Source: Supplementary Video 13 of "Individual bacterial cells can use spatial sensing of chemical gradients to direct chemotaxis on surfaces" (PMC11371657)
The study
The authors use microfluidics, cell tracking and a fluorescent reporter to ask how surface-attached Pseudomonas aeruginosa, which move by pili-based 'twitching', sense gradients of the attractant succinate.

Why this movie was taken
It is one of 16 fields from experiments in which a succinate gradient across a flow channel is switched by 180°, so that cells that are not moving can be examined. Cells are strain PAO1 ΔpilT carrying a PilT-YFP fusion (PilT is the pilus retraction motor). YFP fluorescence is white. Blue is false-coloured dye, which in this movie labels the medium containing succinate (2 mM maximum); the other medium has none. The bottom arrow points towards increasing succinate. Flow runs top to bottom. Single panel; YFP images were taken about every 2.5 min; printed clock 0.0 to 75.0 min; scale bar 10 µm. The movie pauses in places, and the authors' labels may appear on some cells.

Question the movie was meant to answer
In cells that stay in place, does the PilT-YFP distribution change after the gradient is switched, and if so, how does it relate to the gradient direction?

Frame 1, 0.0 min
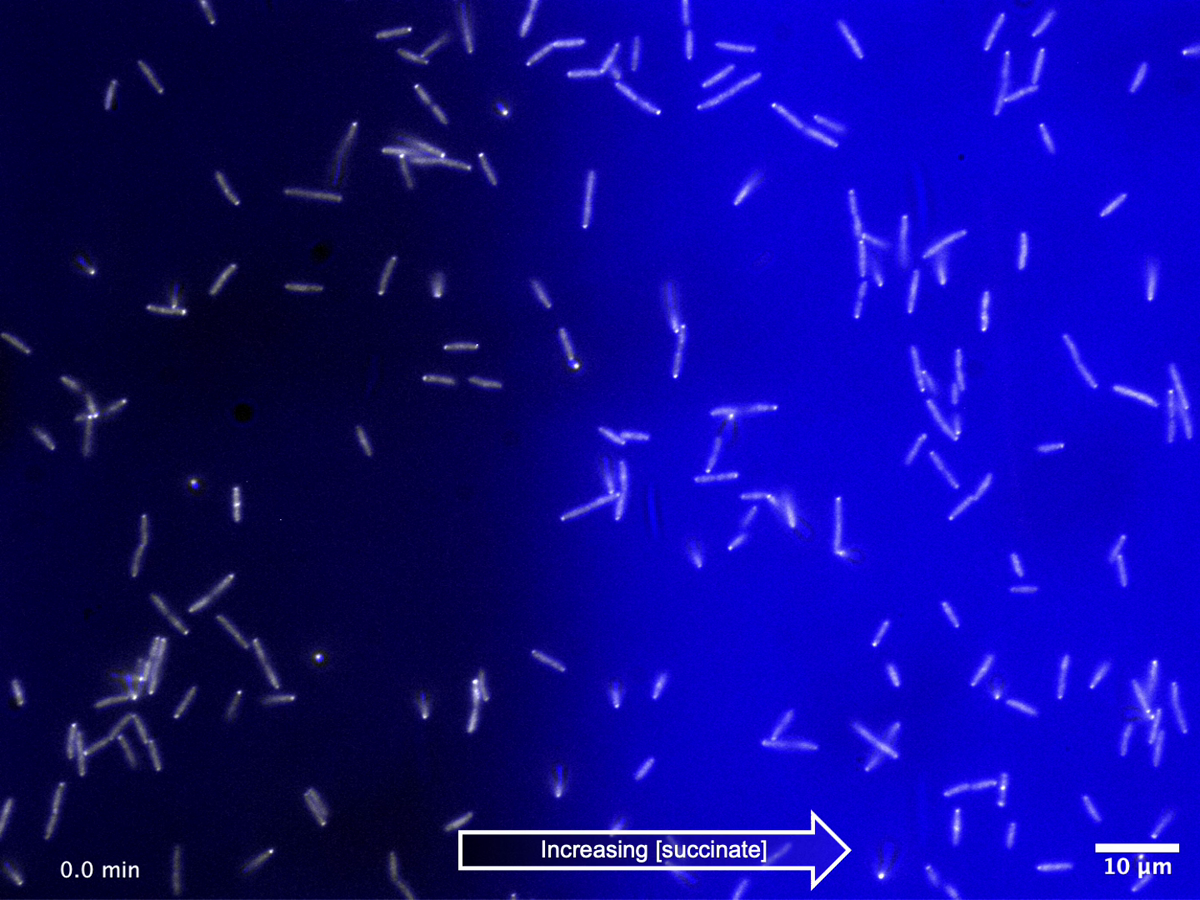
These are surface-attached *Pseudomonas aeruginosa* rods, which twitch by extending type IV pili from their poles, letting the tips stick, and pulling themselves forward. From other work, the ATPase PilB drives extension and PilT drives retraction. Both act on pilus machines at the poles, so a cell reverses by shifting pilus activity to its opposite pole. PilT has been seen at both poles and also gathered at the leading pole, moving when a cell reverses (PMC12632253). Here PilT-YFP is the cells' only PilT, so its polar share is a proxy, though not a direct readout, for where retraction machinery is gathered.

Succinate-laden and succinate-free streams flow side by side, and diffusion between them creates a gradient across the flow. The dye shows a transition zone about 30 µm wide across the middle of the field, with flatter concentrations on either side, so cells in the zone should feel the steepest gradient. Reversing it tests whether a stationary cell redistributes PilT according to gradient direction, without movement supplying the comparison over time.

At this starting point, PilT-YFP forms polar foci over a fainter cell-body signal. Some rods have foci at both poles, others one dominant pole, with no obvious shared bias up or down the gradient. One rod also has a mid-cell focus, probably at a division site where new poles will form. Blurred, comet-like cells are probably tilted off the surface, so their apparent asymmetry is unreliable. One frame cannot show movement or PilT exchange.

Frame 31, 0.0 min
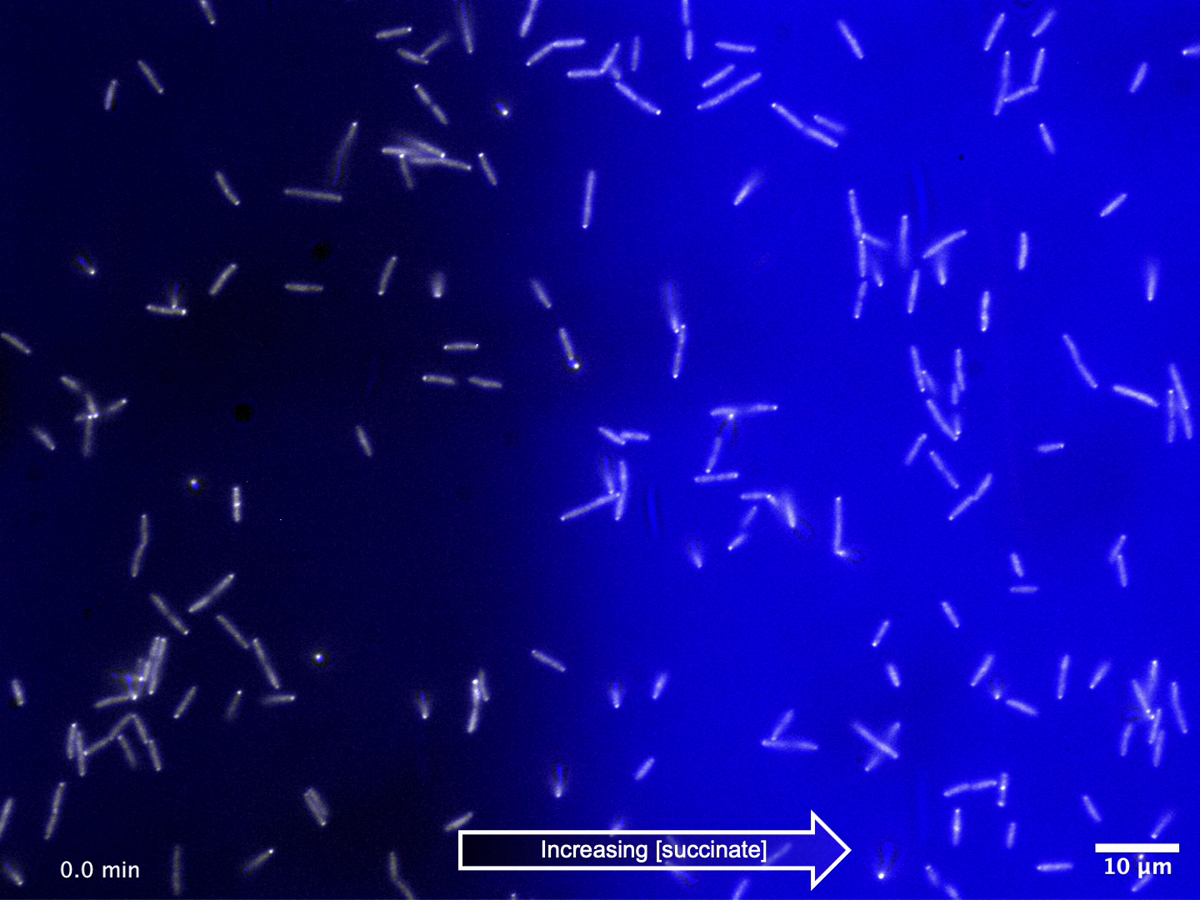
No biological time has passed: the clock holds at 0.0 min, and the cells keep the same positions and the same PilT-YFP foci because the movie is paused on its starting image. This sameness is not evidence that the polar PilT pools are stable, or that the cells ignore succinate.

The starting arrangement does show which cells will be informative. A rod lying along the gradient holds its two poles at different succinate concentrations. A rod lying along the flow, across the gradient, has both poles at nearly the same concentration, so it offers little spatial difference to read. The best test cells are therefore flat rods within the transition zone, pointing up or down the gradient. If they sense succinate along their own length, their PilT balance between poles should probably shift after the switch in a way set by their orientation.

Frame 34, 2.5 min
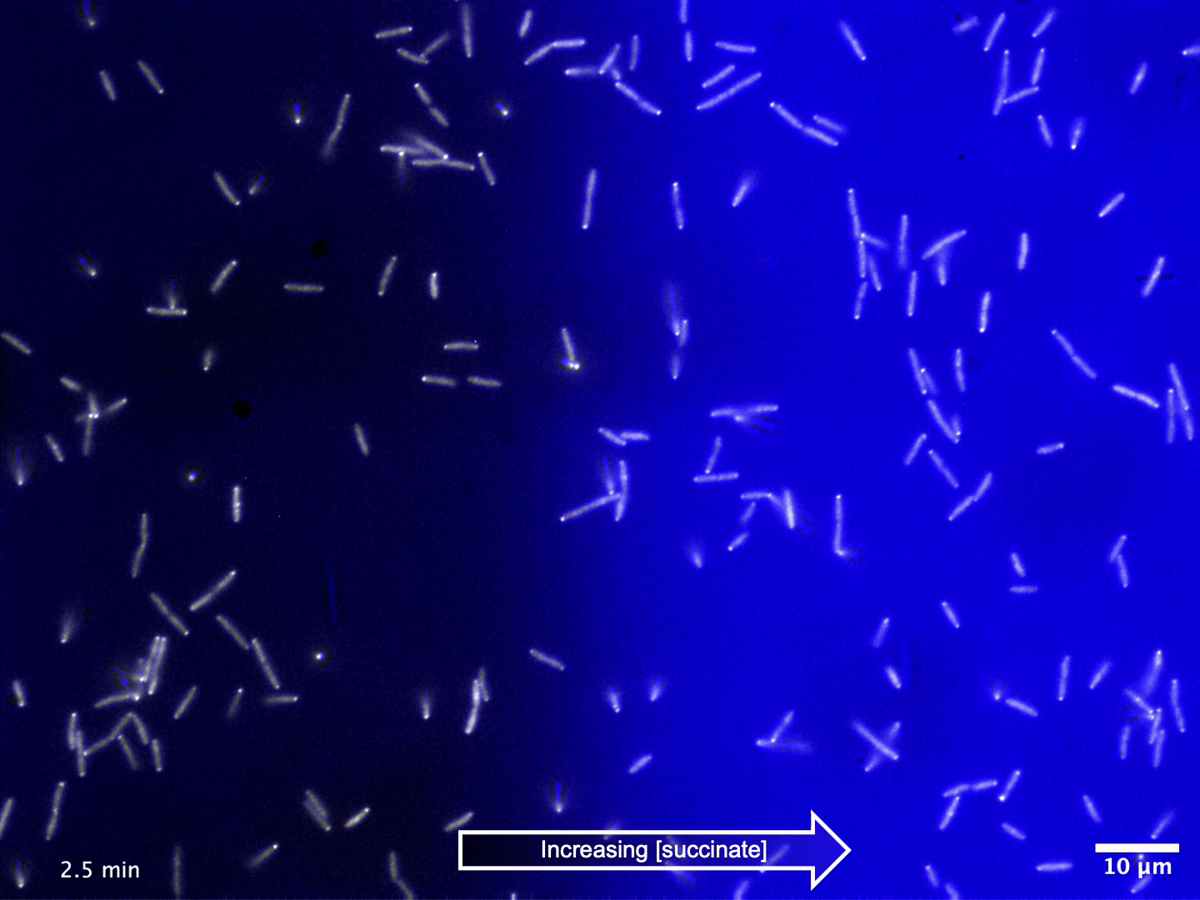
Most attached cells hold their places and broadly keep their PilT-YFP pattern over these 2.5 min. In the transition zone, the long rod lying along the flow keeps its brighter downstream pole, and nearby flat rods show no consistent shift of polar signal toward either side. The succinate profile has not reversed, so this is a baseline: polar PilT pools can persist between images, although individual molecules may still be exchanging.

The clearest changes are in attachment. A few rods are gone, including a flat one on the low-succinate side, and others have appeared, probably by detaching into the flow and landing from it, though surface movement between images can't be excluded. One short cell that looked like a comet with a single bright lower pole now lies flatter and shows foci at both ends, the upper one brighter. Its tilt could have hidden the second focus, so this is not good evidence that PilT switched poles.

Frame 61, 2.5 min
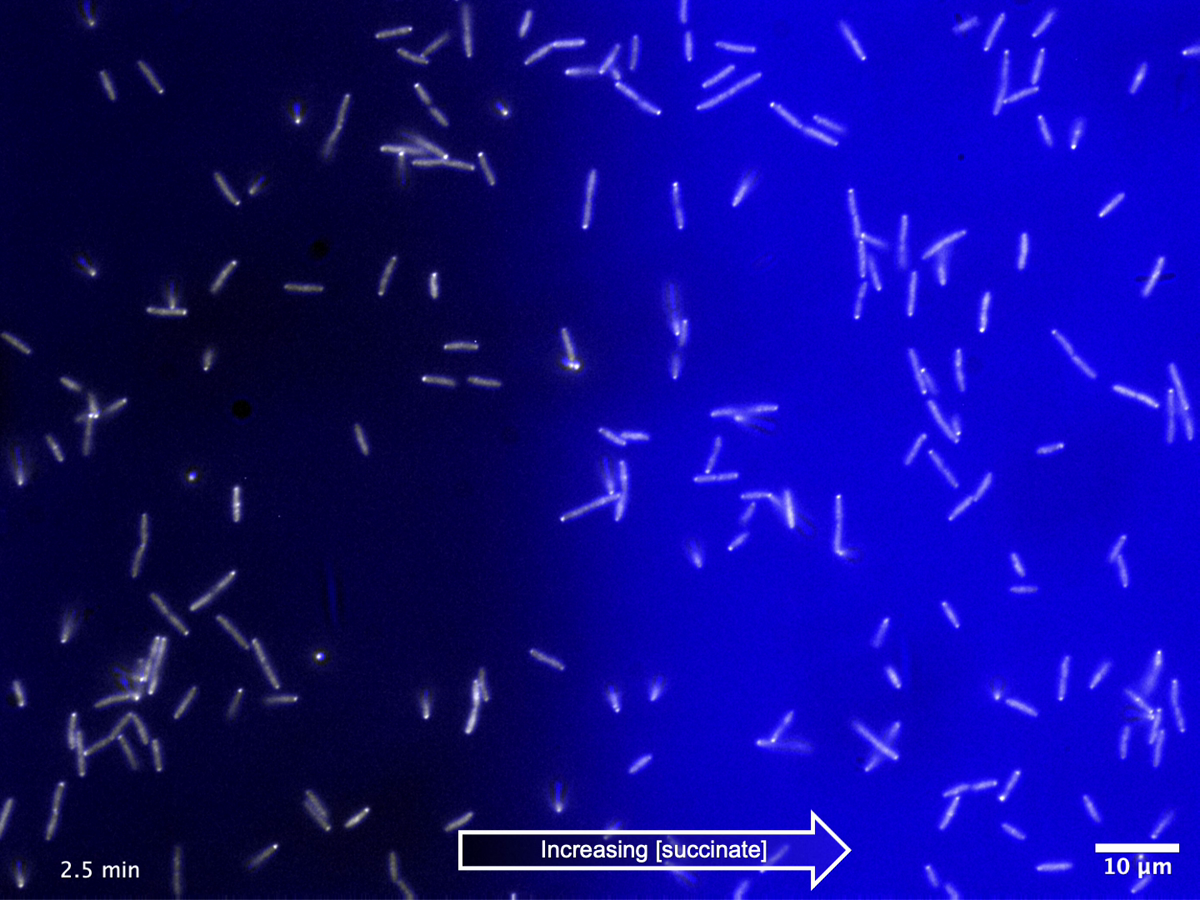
The cells have had no new biological time to respond: the clock still reads 2.5 min, and every rod keeps its position, its PilT-YFP foci and the same succinate profile while the movie holds on this image. This adds nothing about how long a polar PilT pool lasts, and the gradient has still not been reversed.

The held image does show that neighbouring cells in nearly the same chemical surroundings differ in their PilT arrangement. On the low-succinate side, some flat rods carry foci at both poles, one short rod also has a mid-cell focus, and others have only faint polar signal. Each cell's own state, such as its division stage, the age of its poles or recent pilus activity, probably sets much of this pattern. A gradient response would therefore have to be judged by comparing each cell with itself before and after the switch.

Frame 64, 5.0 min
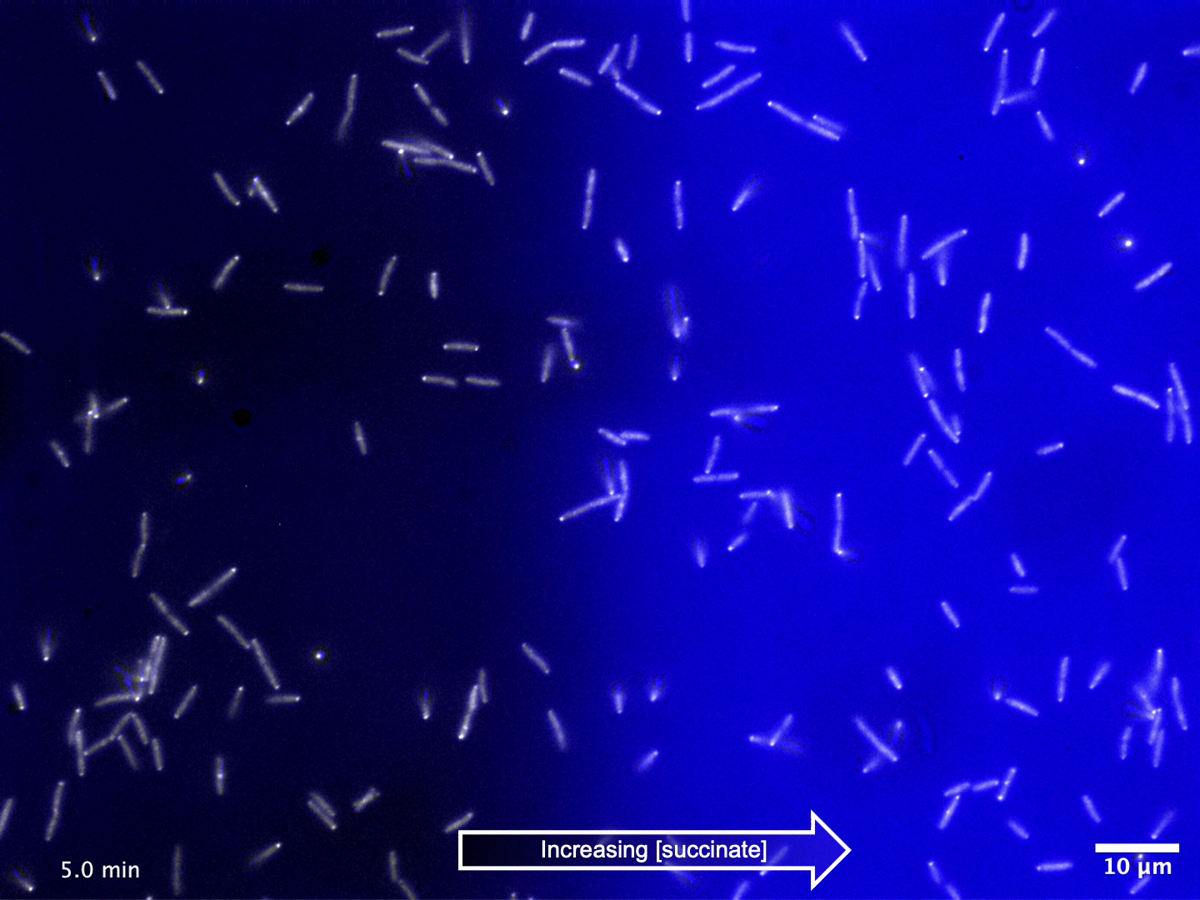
Before the switch, the cells that stay put largely keep their PilT-YFP arrangement, so the baseline now covers 5 min with the succinate profile unreversed. One useful test cell, a long rod lying partly along the gradient at the edge of the transition zone, keeps a clear focus at its low-succinate pole, although neighbours overlap its other end.

PilT is not fixed in every cell. On the low-succinate side, an isolated, nearly stationary short rod now shows a mid-cell focus that was not evident before. This is probably PilT gathering at a division site, where the daughters' new poles will form, although a slight change in focus could have exposed it. Cell-cycle changes could therefore alter PilT distribution without any gradient response.

Attachment also keeps turning over. The other rod with a mid-cell focus is gone, and a similar one sits downstream, possibly the same cell carried by flow. A rod nearer the transition zone has pivoted toward the flow axis, probably because it is held loosely.

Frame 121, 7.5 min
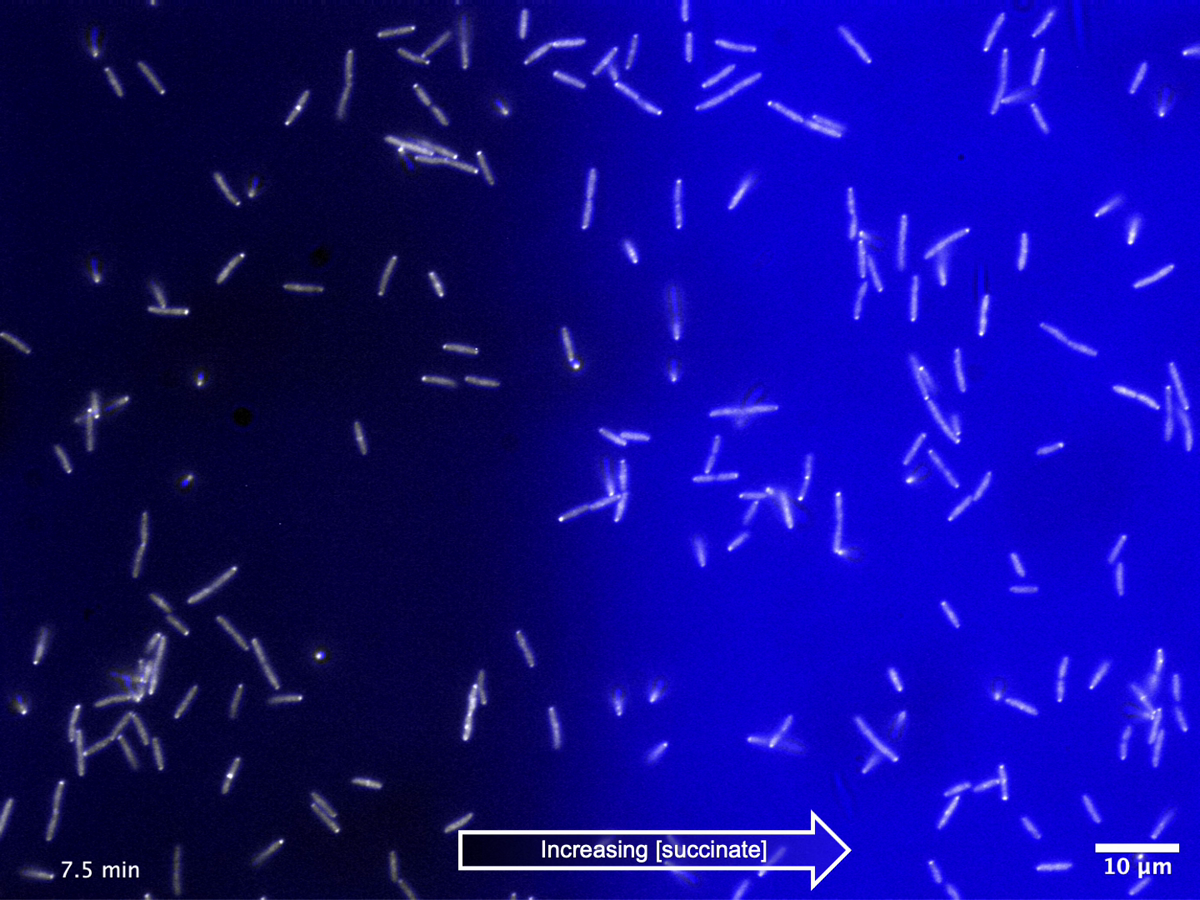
Cell division is now changing this baseline population. On the low-succinate side, a long rod that looked continuous at 5.0 min is now two short rods lying end to end, slightly offset, so its daughters have probably just separated. On the high-succinate side, two rods that met end to end have also come apart, perhaps for the same reason. Each separation turns a former mid-cell site into two new poles, so a newborn cell's PilT balance may reflect pole age rather than succinate.

The unreversed gradient still produces no consistent polar shift. The long test rod at the edge of the transition zone keeps its PilT-YFP focus at the low-succinate pole.

Not every cell is stationary. On the low-succinate side, a long kinked rod, probably dividing, crawls about 3 µm upstream in 2.5 min, as it did in the previous interval, with a PilT focus at its leading pole. Flow would push it back, so pilus retraction is the likely motor, and upstream twitching is known from other work (PMC6787227). Its path runs along the flow, so it says little about succinate.

In the transition zone, two of three clustered cells have disappeared, probably detaching, while the third stays put. The bright spot near its downstream end is a separate object about 1 µm away, probably a cell standing on end, so it does not report this rod's PilT.

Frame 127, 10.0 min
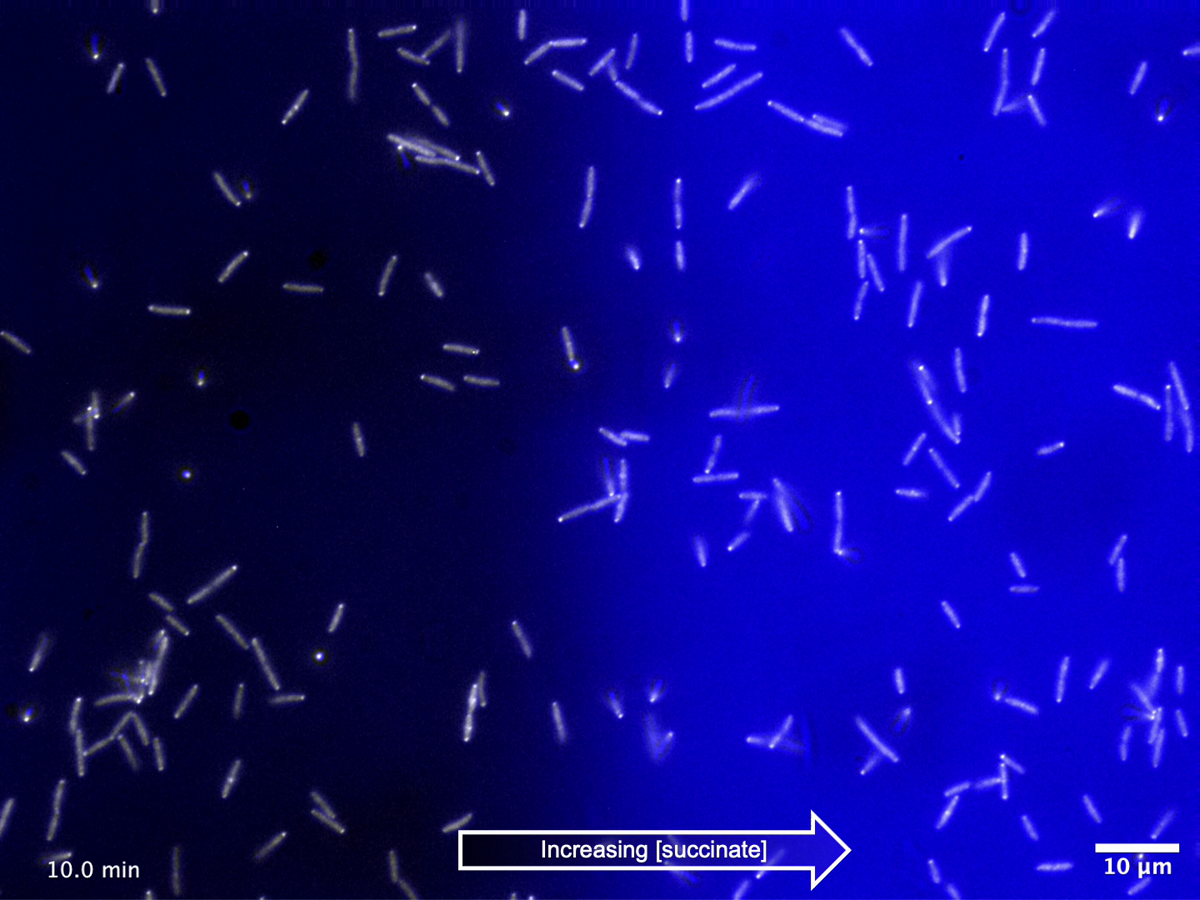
The succinate gradient still runs in its original direction, with the transition zone unchanged in position and width, and the cells that stay attached mostly keep their polar PilT-YFP pools, so the baseline now covers 10 min.

At the low-succinate edge of the transition zone, two rods pivot slightly and now show a sharper focus at the upstream pole, while their downstream ends look blurred. Probably each is loosely held and has tilted in the flow, so this is weak evidence of PilT moving between poles.

The kinked rod on the low-succinate side crawls on upstream by another 2.5 µm, still with a focus at its leading pole. Its steady pace of about 1 µm per minute shows that these cells can twitch before any reversal of the gradient.

The long test rod keeps its low-succinate focus, but a bend and faint gap near its middle suggest a dividing cell or two daughters end to end. I should not have treated it as one cell whose ends compare succinate.

Turnover continues: on the low-succinate side one of two short rods with a mid-cell focus is gone, and another rod has appeared upstream, probably a new arrival.

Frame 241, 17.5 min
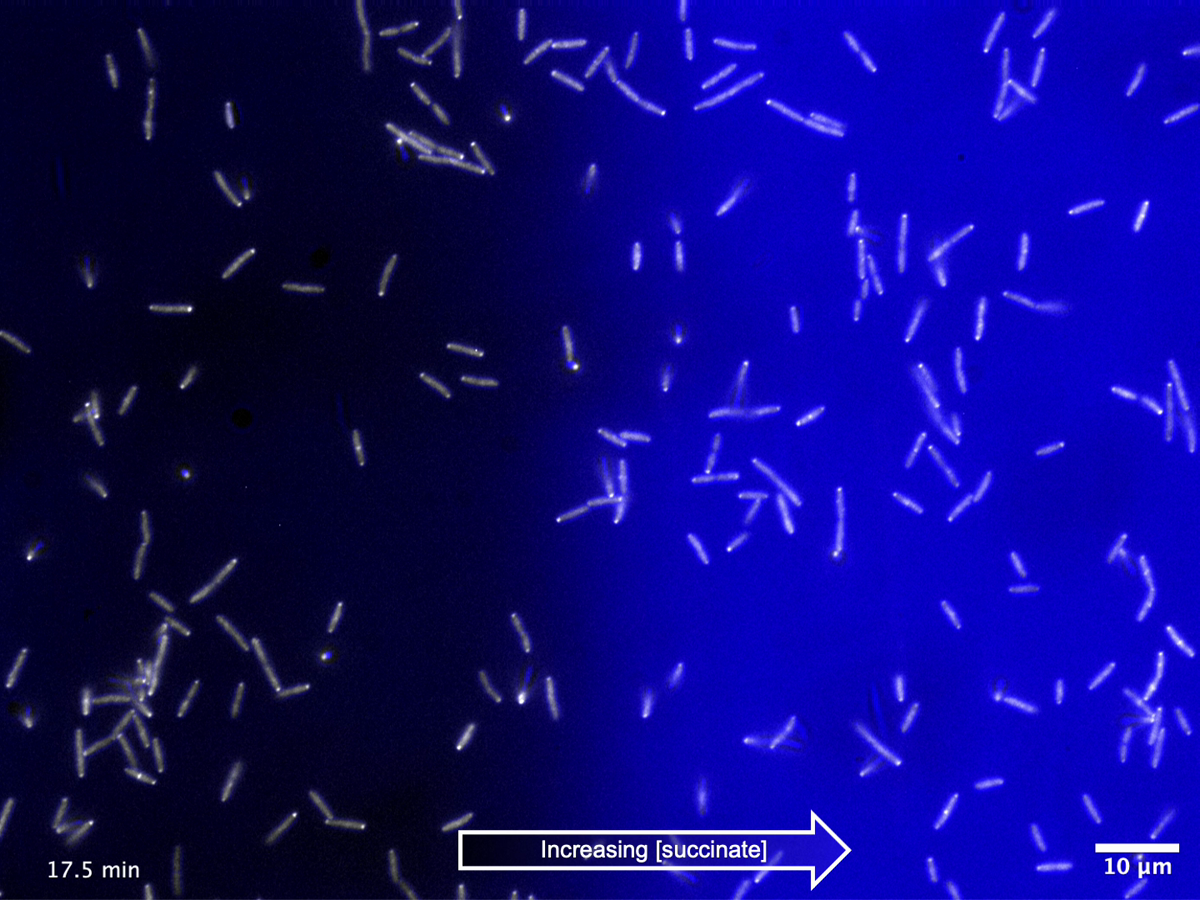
Growth and division are still reshaping this baseline population: the succinate profile has not reversed, and no shared shift of PilT-YFP toward either side appears. The former test rod at the transition zone's edge now reads as two short rods meeting at a kink, supporting the suspicion that it was dividing. Nearby, on the low-succinate side, a long rod with several foci gives way by 15 min to a short rod with a mid-cell focus. It probably divided and lost a daughter.

Some cells settle onto the surface. In the high-succinate cluster, a blurred, overlapping pair resolves into two flat rods, and a neighbouring tilted cell flattens, revealing an upstream polar focus. These foci probably became visible through settling rather than PilT redistribution.

The rod beside the fixed bright spot in the transition zone also stays in place, and its own two poles remain faint and nearly equal. Because it lies mostly along the flow, it is a stability control at best, and a weak test of gradient sensing.

